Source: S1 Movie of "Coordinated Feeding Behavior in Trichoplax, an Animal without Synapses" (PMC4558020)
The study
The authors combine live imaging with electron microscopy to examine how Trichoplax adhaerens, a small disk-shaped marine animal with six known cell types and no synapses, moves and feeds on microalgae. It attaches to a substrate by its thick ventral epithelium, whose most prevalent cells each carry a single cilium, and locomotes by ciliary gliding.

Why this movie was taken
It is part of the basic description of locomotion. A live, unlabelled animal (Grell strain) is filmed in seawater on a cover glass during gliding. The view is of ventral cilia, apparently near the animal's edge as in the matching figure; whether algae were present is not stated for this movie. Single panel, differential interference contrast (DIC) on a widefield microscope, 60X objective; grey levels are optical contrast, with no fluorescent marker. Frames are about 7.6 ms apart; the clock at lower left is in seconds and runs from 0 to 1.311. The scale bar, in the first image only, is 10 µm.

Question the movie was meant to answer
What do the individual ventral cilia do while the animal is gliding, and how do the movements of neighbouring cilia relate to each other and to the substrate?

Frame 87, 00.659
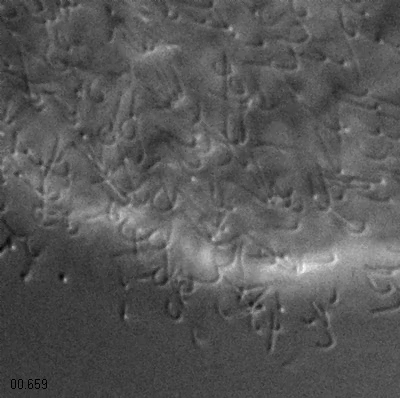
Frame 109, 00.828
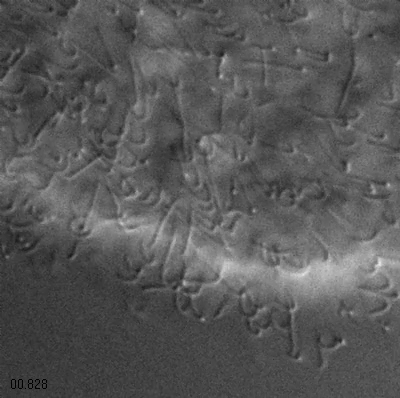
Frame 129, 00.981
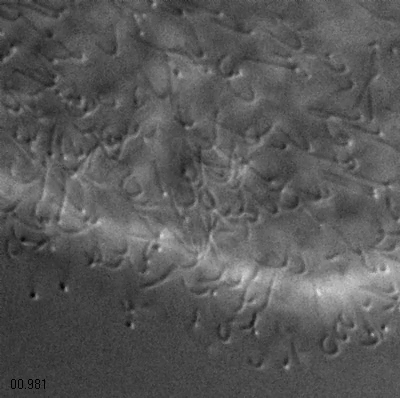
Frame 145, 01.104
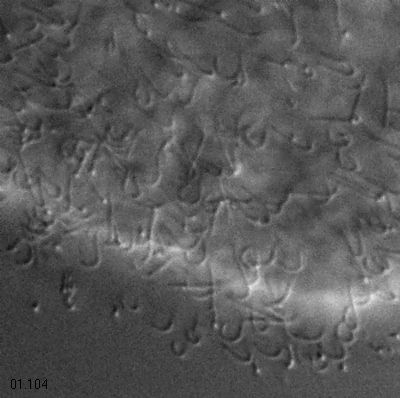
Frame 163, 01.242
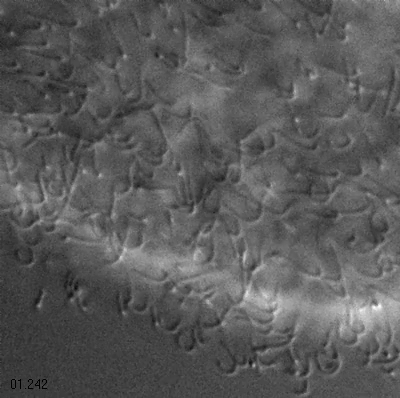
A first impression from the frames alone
A bright paired tip-like spot persists for about 0.5 s and creeps forward much more slowly than the body. Frames: a compact bright spot or pair recurs at almost the same place from about 0.67 to 1.20 s. By eye it shifts about 3-4 µm, mostly toward the margin, while the body glides about 13 µm at the measured speed. Shafts end at it early (frames 88-109); later the spot is seen while the shafts around it change. Inference: this is well beyond the 0.1-0.25 s holds in the notes. Successive cilia may reuse one sticky site, one cilium pair may hold unusually long, or a mucus granule may be trapped in the gap. An intermediate speed is what sheared material between moving body and fixed glass would show. The contact sheets skip frames, so continuous identity is not proven.

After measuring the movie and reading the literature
Slow bright spot is mostly different cilia tips
A bright spot that seemed to sit under a gliding Trichoplax for half a second was not one lasting object at any of five places checked; different cilium tips took over from one another, although one single tip nearby did hold the glass for about 0.46 s while slipping slowly forward.

The claim fails its main test, frame-by-frame continuity. None of five candidate sites holds one visible spot through frames 88-157. Two caveats come first: the reader's location was loose, so I cannot be sure which object was meant, and no other movie resolves cilia, so repetition is untestable.

Trichoplax glides on one cilium per ventral cell, and the paper says the tips appear to touch the glass and give traction. Here the body moves about 25 µm/s, or 13 µm during the window, as the reader stated. At the best-fitting site, the bright object is in turn a loop, oblique shafts, two parallel shafts, a rosette of tips and a blob. Texture there moves at body velocity, and a kymograph shows a body-speed band crossed by separate tip lines. The likely story is a bright patch of the animal over which different cilia plant in turn. That the patch is tissue relief is inference.

Two results count against this. At a second site, a strict track covers the first third of the window (f58-111). At a fifth site, found by search and too far inward, a track covers 64 of 70 window frames. Viewed every second frame, it is one tip on one shaft from f66 to about f126, some 0.46 s, creeping about 2.6 µm; it then doubles and other tips replace it. So unusually long holds are real, and the reader may partly have seen one.

Across the field, a stricter linker gives 834 segments: median 100 ms, 9% at least 30 frames long and 3% at least 45. This tail is an upper estimate: only 7 of 14 sampled long segments were clearly one tip, judged by eye and not blind. Of 74 long segments, 62 moved forward and 12 did not; the mean is 0.19 of body speed (0.14-0.24). Simultaneous tips differ, so this is not stage drift, but since half the sample may not be single tips, the average slip of true tips is not established.

Reuse of one sticky site was tested. New holds begin near old ones about twice as often as chance, but equally so if the site is assumed to move, and not at longer lags. Crowding or broken tracks suffice; power is limited. No independent particle was recognised, though mucus trails are known; a label would be needed.

Fig 1, S1 Fig and S2 Fig were opened; only Fig 1 shows this experiment. The passages read report tip contact and asynchronous beating, but no dwell or slip. What remains is modest: one clear long, slipping hold, in one animal.

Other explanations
1. One cilium holding unusually long (about 22% as the main part of what the reader saw). For: 1 clear case at E, f66 to about f126, ~0.46 s, and a second tip near (35, 150), about f117-165, ~0.37 s. Against: neither spans frames 88-157 and both are too far inward; strict segments >=45 frames are 27 of 834, a tail rather than a special site.
2. Successive cilia reuse one sticky site on glass (about 8%). For: new holds start near old ends about twice as often as chance (18 of 442 vs 9.5±3.4 at 4 px). Against: at lags of 5-15 frames the excess is similar for assumed site speeds of -0.5 to 1.25 body speed (32 at v=0, 42 at -0.5, 38 at 0.25; null about 14); at 15-30 frames it is absent at v=0 (28 vs 23.5±4.5). Crowding and broken tracks suffice; power is limited.
3. Mucus granule (about 4%). For: mucus trails are documented (PMC6737977). Against: no shaft-independent particle was recognised in the crops viewed. The deciding test, a mucus label with TIRF or reflection contrast, cannot be run here.
4. Stage drift or fixed pattern (about 1%): simultaneous holds mostly range from near zero to half body speed, some backward.

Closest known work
Nearest: PMC4558020 (opened), same movie: tips contact the substrate, beat asynchronously and appear to give traction. Left over: one measured ~0.46 s single-tip hold with slow slip, and a dwell distribution inflated by hand-offs.
PMC6737977 (opened, passages): cilia 'transiently contact the substrate during each stroke'; mucus trail needed for gliding; no single-tip tracking in those passages.
PMC5612019 (opened, passages): ciliary arrest, pausing, gap about 6 µm; no tip dwell there.
PMC10089153 (opened, passages): collective crawling by optical flow; cilia not resolved.
Preprints on 'walking' Trichoplax cilia are recalled from memory, were not found by search and were not opened: a lead only, which could well already cover dwell and slip.

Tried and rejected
Four sites chosen from the description and a fifth from an occupancy search over drifting sites (near y 66, x 300; 0.86 occupied at 0.15 body speed): none is one persistent spot. A stricter appearance-based linker was added; it shortened the tail (>=45 frames from 55 to 27) but still joined two tips at E, so tracking alone does not prove identity. Site reuse: excess not specific to the glass frame. Stepping of the same cilium in the body frame: no excess (46 vs 44.6±6.9), so successive steps could not be linked. An early flow script returned no output and was redone. Not possible here: mucus label, TIRF, a second gliding movie.

